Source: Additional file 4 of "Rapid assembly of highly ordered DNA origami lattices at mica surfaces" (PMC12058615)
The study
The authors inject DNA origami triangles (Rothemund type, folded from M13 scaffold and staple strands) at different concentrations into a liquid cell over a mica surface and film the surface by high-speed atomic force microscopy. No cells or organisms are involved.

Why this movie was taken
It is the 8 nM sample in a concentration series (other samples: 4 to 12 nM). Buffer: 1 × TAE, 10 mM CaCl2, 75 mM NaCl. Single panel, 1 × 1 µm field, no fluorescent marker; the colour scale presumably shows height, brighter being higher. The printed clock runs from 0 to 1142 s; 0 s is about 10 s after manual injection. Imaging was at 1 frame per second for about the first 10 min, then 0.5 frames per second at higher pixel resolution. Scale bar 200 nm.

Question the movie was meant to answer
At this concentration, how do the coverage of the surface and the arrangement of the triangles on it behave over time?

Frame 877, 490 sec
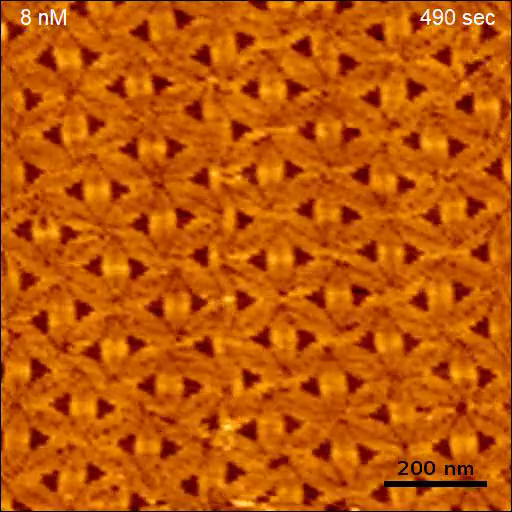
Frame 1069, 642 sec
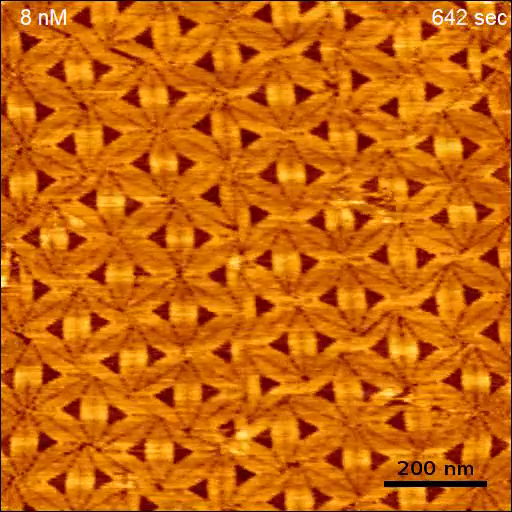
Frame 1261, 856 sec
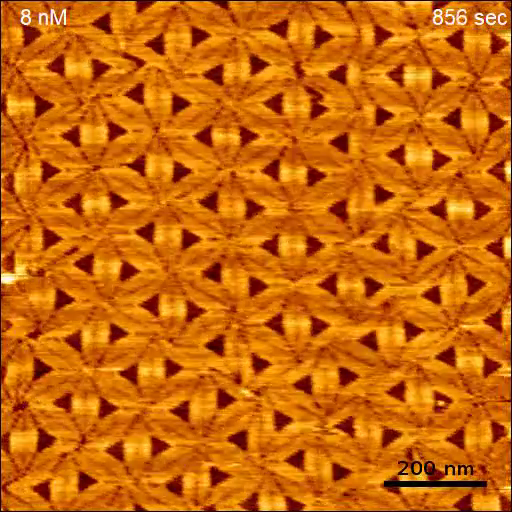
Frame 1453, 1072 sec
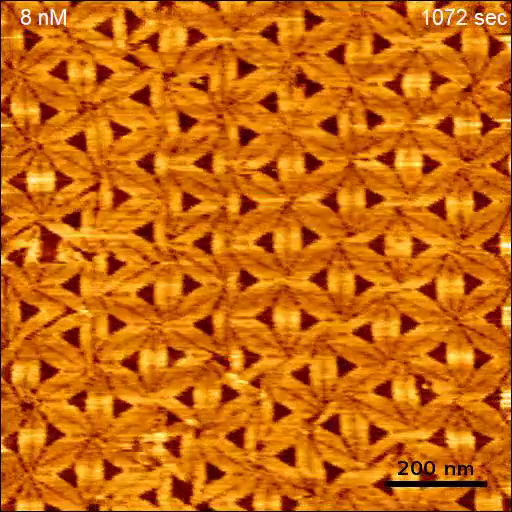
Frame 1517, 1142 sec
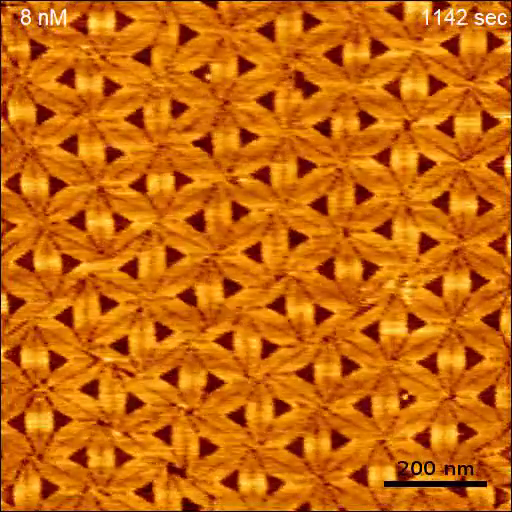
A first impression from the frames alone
One triangle-sized opening is followed by a slip that travels down a column. Frames: an opening flanked by raised fragments is present at about 898-900 s; nearly level pairs below it then go out of register, reaching the middle of the field by about 920 s and well below by 930 s, and the columns remain staggered at 948-1096 s. Inference: a missing triangle may supply the free length that lets a caged column slide unit by unit, like a dislocation moving away from a vacancy. The order in time is clear, but the cause is not: the slip direction lies along the slow-scan axis, so the tip could carry it.

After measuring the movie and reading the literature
A row of DNA triangles slides and loosens
In one place in a packed layer of DNA triangles a hole opened and, about 20 seconds later, the row below it held two fewer triangles and slid up towards the gap, the nearest moving most, and stayed loosely spaced; what set it off is not known.

What is missing comes first. The cause was not tested: raw scans, scan reversal and a tip-free record were unavailable, and slip episodes have no time-shift control. Two general tests went against the idea that openings drive slips.

DNA origami triangles pack on mica in alternating orientations, so a vertical strip forms a zigzag between two straight edge lines. The first reader saw an opening above such a strip and then a slip running down it. In this single event the order is right, but the details change.

At 896 s a cavity opens; at 900-916 s it measures 282-434 px2, against 190 for an ordinary hole and about 1,630 for a whole triangle. Two rows shift up and the third stays. Nothing more happens for 16 s. Between 916 and 924 s the strip goes from four right- and four left-pointing holes to three of each, and the survivors move up by 43 px at the top fading to 18 px at the bottom, lower rows lagging. Nothing moves below y about 360. The spacing of the strip grows from about 70 to 82-89 px and stays so to frame 1399. That two triangles left the surface is inferred: the whole-field count shows no lasting fall, and a triangle from above entered the top of the gap.

Of three episodes examined outside this movie, one matches in part: at 10 nM an opening is followed by one fewer right-pointing triangle and a graded shift. Across five movies, 52 of 75 slip episodes follow an opening and 18 have none; in this movie 5 of 12 follow one, two of them this event. Individual jumps follow openings above the control in four of five movies, but openings follow jumps nearly as often, and jumps do not point towards openings (mean cosine -0.07; three movies point away). Small slips also preceded the opening here, some in another column. So opening and slip are associated, with no one-way cause shown.

The tip is a credible trigger: frame 1297 is cut horizontally through the affected triangle, old state below and new above. As driver it is less likely, since vertical slips in this movie run up and down almost equally (53/43).

The source paper already says rearrangement starts after single triangles desorb, and the nearest opened review shows line defects annealed by concerted rearrangement in the same kind of lattice. What remains is a faster record of one strip loosening: a new case of a known kind. The primary papers behind refs 17, 23 and 25 and the images of Figures S1-S4 were not opened.

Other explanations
1. Tip as trigger (about 0.5) or as driver of the whole slip (about 0.25). For: frame 1297 is cut at y about 92, opened state above and old lattice with R10's intact hole below, so the change coincided with the tip at that triangle; if read as one scan it was scanned upward, the direction of later motion. Vertical jumps outnumber horizontal in 6 nM (0.43/0.19) and 10 nM (0.44/0.20), though vertical lattice edges would also give this. Against: in 8 nM vertical and horizontal jumps are equal (0.28/0.31), up/down is 53/43 (10 nM 64/60), and the slip waited 16 s through several scans. One cut is one case; scan direction in other frames was not established (stretch test negative, without positive control).
2. Lattice instability with opening and slip both as symptoms (about 0.4). For: movement before the opening, including another column; near-symmetry of openings before and after jumps and no motion towards openings; 6 of 12 episodes in this movie have no opening before or after, 18 of 75 over all movies. Against: the largest shift is graded towards the gap and coincides with the lower strip count.
3. Drift or scan distortion (<0.03): same-row neighbours stay put.
4. Tracking error (<0.05 for the strip shift): visible by eye and in raw positions; slanted gaps taken for holes in frame 1318 were excluded by looking.
These are not exclusive, so they do not sum to one.

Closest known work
Nearest opened: PMC9853508 (review 'Dynamics of DNA Origami Lattices', matching passages only). Same: HS-AFM of triangle lattices without blunt-end stacking; formation and annealing of a line defect (Fig. 1b, about 51 s between images) needing concerted rearrangement of many neighbours; replacement of damaged triangles; lattice strain promoting desorption of misfits. Left as new: a 2-4 s record of one strip losing two holes and relaxing in a graded way, with persistent loose spacing.
PMC12058615 (source, opened): states desorption then rearrangement; tracks no event.
PMC8252642 (passages): defects of all dimensions arise during rearrangement; no dynamics.
Abstract or its opening only: PMC4560778 (lattices on lipid bilayers), PMC7496922 (tip effects on DNA origami), PMC11533158 (defect repair in DNA-mica crystals). Primary papers behind refs 17, 23 and 25 were not opened, so a prior description there is possible.

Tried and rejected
First hole detector gave 165-182 detections per frame, too many; replaced. Track identities across 916-920 s were mislabelled by the fixed jump limit; raw positions were used. No front speed: step 2 had already reached y about 350 in the first kept frame. Pooled test for motion towards openings: negative, three movies pointing away. Alternating scan direction: nothing found, no positive control. Whole-field count: no lasting fall. The claim in my earlier draft of a clear pair loss in the 10 nM movie was narrowed to one right-pointing triangle. 'Not refilled' was narrowed to the lower strip. The episode detector includes small three-hole groups and likely some tracking errors.

